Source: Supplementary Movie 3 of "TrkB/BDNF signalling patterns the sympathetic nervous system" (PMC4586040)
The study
The authors film fluorescently labelled primary sympathetic ganglia (PSG) in living chick embryo trunk slices. It was already known that these ganglia, first formed near the dorsal aorta, later shift dorsally. The authors ask how the cells behave during this shift and test the roles of preganglionic axons and BDNF/TrkB signalling.

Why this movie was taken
It is part of the basic description, without manipulation, at a late stage of the shift (about HH stage 28). Premigratory neural crest was electroporated with an EGFP plasmid; transverse slices about 150 µm thick were cultured and imaged by confocal microscopy. The film is greyscale, single panel; bright signal is presumably EGFP in neural crest-derived cells. It opens with a drawn schematic and text, not data, marking the PSG, ventral root (VR), splanchnic nerve (SN), dorsal root ganglion (DRG) and preganglionic neurons (PGN). The live images seen are unlabelled; the identity of the bright band at upper right is not stated. Images were generally taken every 5 min; no clock or scale bar is visible in the frames supplied.

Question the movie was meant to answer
How do the labelled cells and the overall shape, size and position of the cluster behave over time at this stage?

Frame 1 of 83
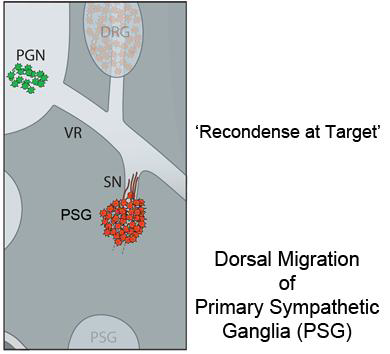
The system is the chick primary sympathetic ganglion, a cluster of neural crest-derived neuroblasts and glial precursors that must be wired to the spinal cord. Trunk crest cells migrate ventrally and, as known from earlier work, first aggregate near the dorsal aorta, where aortic BMPs promote their noradrenergic fate. The ganglion later shifts dorsally, toward the spinal nerve. Preganglionic neurons in the spinal cord send axons out through the ventral root, and these axons will synapse on the sympathetic neurons. They are also a plausible source or carrier of guidance cues, and the study tests BDNF acting through TrkB; this unmanipulated film cannot test that itself.

This opening frame is a drawing, so it shows the authors' model and no living cells yet. It places the ganglion as a compact cluster at the ventral end of the splanchnic nerve, with processes reaching up into the nerve, well dorsal to a faded outline of its earlier site. The caption "Recondense at Target" proposes that cells which had dispersed to travel are now packing together again. The EGFP-labelled cells should show whether the cluster really tightens, keeps advancing or holds its place, and whether its cells stay motile. Electroporation labels only some crest cells, so EGFP will sample the ganglion rather than outline all of it.

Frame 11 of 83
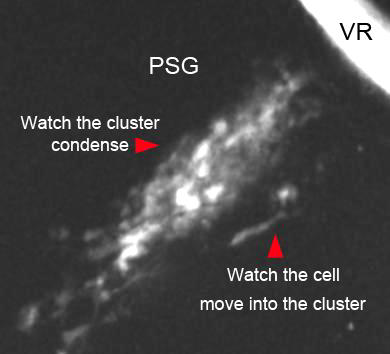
The sympathetic ganglion appears at this late stage as a loose, elongated stream of cells, less compact than the drawing suggested. Its long axis points at the strongly labelled nerve, which the authors now mark as ventral root. That signal could come from crest-derived Schwann cell precursors along the nerve, or from motor and preganglionic axons if the electroporation also reached the ventral neural tube; this movie cannot separate them. The dorsal tip tapers toward the nerve but stops short of it, at least in the labelled cells, while scattered cells and thin processes trail at the ventral end. This shape fits a population drawn out along its dorsal route, with laggards still to be gathered in.

Beside the cluster, a slender cell or process lies roughly along the same axis, close to a rounder cell. Its spindle shape suggests a motile cell, though it could be a neurite. This is a held, captioned still, so condensation and the cell's entry remain the authors' captions, not yet observed events. Tightening would probably need cell–cell adhesion, such as through N-cadherin, to win over dispersal.

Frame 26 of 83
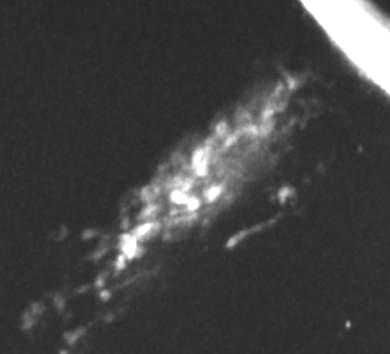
The living film starts here, and the ganglion is the same loose, elongated stream as in the captioned still. That still was a held copy of the film's second time point, so it lies one imaging step after this image, nominally 5 min, and differences between the two must be read in that order. The outline and the distance to the ventral root are nearly the same in both, so nothing can yet be said about condensation or advance.

Even within that single step cells are moving. The brightest mid-ganglion cells sit in a slightly different arrangement, and the cells near the ventral end form a compact clump here that is more drawn out one step later. This looks like local motility, probably cells making and breaking contacts through short protrusions. Fine processes at the dorsal tip could be exploratory protrusions or early neurites, and the ventral stragglers lie outside the cluster.

The slender cell has its thicker, brighter end pointing ventrally, away from the root. That end lies slightly farther ventral here than one step later, so the cell's first small shift is dorsal, while its rounder neighbour hardly moves. This makes slice drift an unlikely cause.

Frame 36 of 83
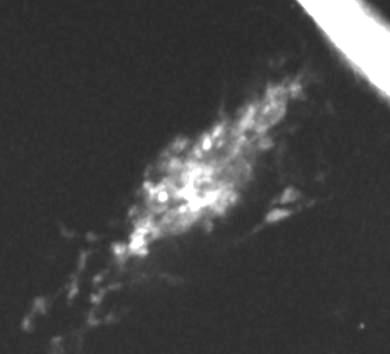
The ganglion now shows its first signs of tightening, by drawing cells inward and not by advancing. The brightest mid-ganglion cells, separate before, have joined into one branching mass, the belly looks fuller, and the ventral end has pulled up slightly. The dorsal tip has not moved closer to the ventral root. Stronger cell–cell adhesion could produce this, though overlap in depth could mimic some of the merging. The ventral stragglers keep rearranging into thin, process-linked strands but remain outside.

One elongated cell shifted dorsally to the ganglion's edge, rounded into a bright sphere, and one step later was replaced by two smaller bodies that moved apart. This is probably a division; chick sympathoblasts are known to keep synthesising DNA while they express neuronal markers [PMC1805739].

The slender cell shortened and moved its body dorsally, toward the root, leaving a thin process trailing ventrally and extending another ahead. It now lies against its neighbour, which has become angular. It is clearly a motile cell, but it has not turned toward the ganglion.

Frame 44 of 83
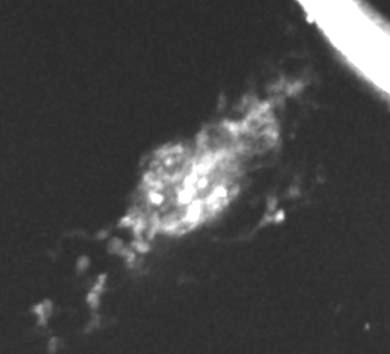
The ganglion is remodelling into a rounder body with a better-defined edge. The flank facing the slender cell has smoothed into a continuous curve, and the stalk toward the ventral root has gathered into a broader lobe behind a thin, wispy tip. This is what cells would do if they were maximising contact with one another, probably through adhesion and cortical tension, but the tip is no closer to the root.

The merging I described earlier was not lasting: the bright central mass has separated into distinct bodies, so those cells were in passing contact or overlapping in depth. The ventral clump has also loosened into dimmer, rounded cells, and the stragglers beyond it have shortened into isolated clusters as their linking strands faded. Compaction therefore favours the core while the ventral end frays.

Outside, the slender cell has shrunk to a small bright sphere with a branched process, its trailing fibre now reaching toward the ganglion, while its neighbour has broken into faint pieces. Rounding for division, retraction or cell death could each explain this.

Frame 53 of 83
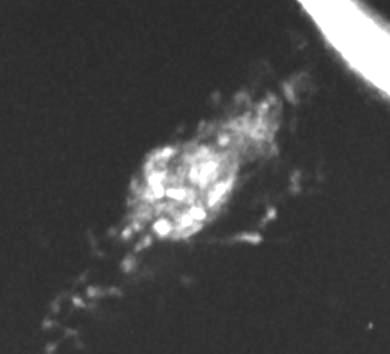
The slender cell outside the ganglion has reversed course and is now heading for it. Its fibre, already reaching toward the ganglion's ventral flank, first thickened. A spindle-shaped body then travelled along it and separated from a small bright remnant left behind. This resembles a neuron-like migration mode, in which a leading process finds a path and the cell body follows. Death of the whole cell is now unlikely, though the remnant could be a shed fragment or a second cell. The fibre's tip appears to meet the ganglion, but the body is still outside.

Within the ganglion, the main body has become more compact and distinct from its dimmer dorsal lobe. Its brightest cells keep exchanging positions, several now lying near the margin, so compaction has not frozen motility. The dorsal tip has gained no ground toward the ventral root; its outermost cells have instead parted from the lobe and stay behind as a few dim, isolated cells on the path to the root. The ventral stragglers have thinned into a beaded chain, either process-linked cells or fragmenting ones.

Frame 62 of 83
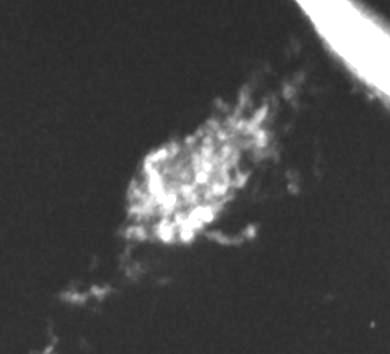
The ganglion is gathering in cells at its ventral flank while its link to the stragglers weakens. The slender cell has thickened its leading fibre into a stout process whose front now touches the ganglion's margin. The bright remnant behind it first elongated into a spindle, then closed the gap and joined the cell's rear. That argues against my suggestion of a shed fragment: it is more likely a second, following cell or a reconnected part of the same one. Contact is clear, but integration is not.

The nearest ventral cells have been drawn into a blunter ganglion end or have dimmed, and the beaded chain beyond has broken into two short groups, so those cells look left behind.

The main body and dorsal lobe now look more continuous along the flank away from the slender cell, where small protruding cells partly fill the notch between them. On the other flank the notch remains, so the two are still joined through a waist. The whole cluster has not stretched out again: it is now only about twice as long as wide, against nearly four times at the start. Elongated dorsal cells lie along the axis to the ventral root but have not advanced. Compaction thus remains dynamic, probably with adhesions continually remade.

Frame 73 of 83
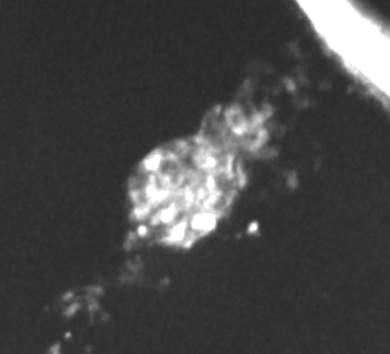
The ganglion has taken in the leading body of the slender cell, by the look of it. Its stout front let go of the rear, shortened toward the ganglion into an oval body against the margin, then sat there as a small bump that flattened into the contour. A process withdrawn by the bright body outside should have shortened the other way, so incorporation is more likely than retraction, although overlap in depth cannot be excluded. The body outside stayed almost stationary, at times joined to the bump by a faint fibre that became beaded. This favours two cells, or a cell that left its rear behind.

The main body is now a smooth-edged ovoid, little changed in its proportions. Small cells that protruded along the flank away from the slender cell were pulled flush with the margin, as expected if cohesion is winning over individual protrusion. The notch toward the dorsal lobe has sharpened on that flank, and the lobe's elongated cells have become rounder and ring-like, perhaps wrapping unlabelled neighbours. The lobe has not advanced toward the ventral root.

Packing has not stopped movement inside. A bright elongated chain along one flank quickly split into separate rounded cells, and a compact sphere appeared at the ventral corner, possibly mitotic or dying.

The ventral stragglers stretched a thin strand toward the ganglion's ventral end, but it broke or withdrew, leaving a group of short, branched cells and, farther out, a small sphere.

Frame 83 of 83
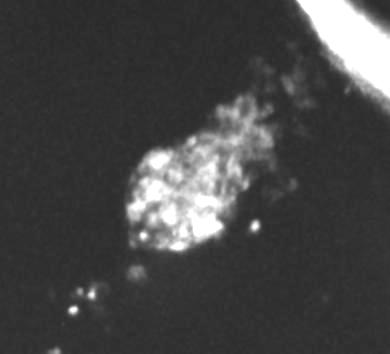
The ganglion ends the film as a compact pear, its dorsal lobe still joined to the main body through a waist. Cells near the junction extended and regrouped, so the sharp notch has opened into a gentler slope and the junction holds more labelled cells, but the waist has not filled. Cells still shuffle inside and along the flanks, probably as adhesions are remade. The dense cluster is no nearer the ventral root, and only a few dim, isolated cells lie between them. Overall, this favours local condensation with continued motility over further advance.

The ventral side is cleaner because the short tail at the ganglion's corner has gone, leaving one dim, rounded cell detached. Within a few frames the branched stragglers lost their processes and shrank to a few bright spheres, which suggests retraction or death, with no sign of recruitment. The body outside the flank likewise lost its faint, beaded process and stayed put as a sphere, so this one did not enter. The small sphere at the ventral corner persisted without dividing, which weakens the mitotic reading, but a death marker would be needed to settle its fate.

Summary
The primary sympathetic ganglion is a neural crest-derived cell cluster that moves dorsally to meet preganglionic axons. This film follows its late phase through EGFP-labelled cells. Frames 1–10 are a drawing and frames 11–25 a held copy of the second time point, so live recording runs only from frame 26 to 83. No clock is visible; if each frame is one 5-min image, that is about 4¾ h.

At the start (frame 26) the ganglion was a loose stream aligned toward the ventral root, trailing ventral stragglers. Most of its shortening came between frames 36 and 48, as it filled out and gained a smoother flank while its ventral end frayed. It then thickened and smoothed more slowly, with a waist between main body and dorsal lobe. A cell body from outside reached its flank and apparently joined it (frames 62–71). By frame 83 it was a compact pear with a cleaner ventral edge. Both ends of the dense cluster drew inward, and it did not advance on the root. Cells kept exchanging positions throughout. Stronger cell–cell adhesion probably drove the packing, but adhesion was not imaged.

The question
The labelled cells stay motile while the ganglion changes from an elongated stream into a compact, smoother-edged cluster that holds its place. The dense cluster shortens by about a quarter and widens by roughly half, going from nearly four times as long as wide to less than twice. Its projected area does not shrink; it stays the same or rises, depending on where the edge is drawn. Its summed label rises by about 40–55%, through cells gathering, piling up in depth, dividing or making more EGFP. Compare frame 26 (elongated) with 44 (rounding), 62 (about twice as long as wide) and 83 (compact pear).

The movie answers shape and position clearly and cell behaviour partly. Size is answered only in relative terms, because labelling is mosaic, depth is unresolved and no scale bar is visible. One slice cannot show how typical this is or separate condensation from culture-induced rounding. It also cannot test preganglionic axons or BDNF/TrkB.

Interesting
First, the ventral stragglers reached a strand toward the ganglion (frames 64–71), then lost their processes and ended as a few small bright spheres (frames 75–83). The ganglion may eliminate cells it fails to gather, through death or detachment. Rounding is clear; death is uncertain, and phototoxicity is possible. A live caspase reporter, plus fixed unimaged embryos, would test this.

Second, a slender cell outside the ganglion moved toward the root (frames 26–36), then reversed. It sent a fibre to the ganglion's flank, and a body followed it and merged with the margin (frames 49–71), leaving a sphere outside (frame 83). The ganglion might attract nearby cells locally. Reversal and contact are sure, and incorporation is likely; attraction is a guess from one case, and one cell or two is unresolved. Sparse nuclear and membrane labelling would track it, and adhesion or chemokine blockade would test attraction.

Third, a waist between dorsal lobe and main body appeared by about frame 44 and persisted to frame 83, its notch varying but neither closing nor cutting through. The two parts may differ in adhesion or fate, such as glial versus neuronal. In mouse, Schwann cell precursors on motor nerves add neurons and satellite glia to sympathetic ganglia after the crest has seeded them [PMC11329663], so a nerve-side contribution is one possibility; no cell was seen arriving from the root. The waist is fairly sure; the cause is speculative. Staining for SOX10, TH and N-cadherin after imaging would test it.

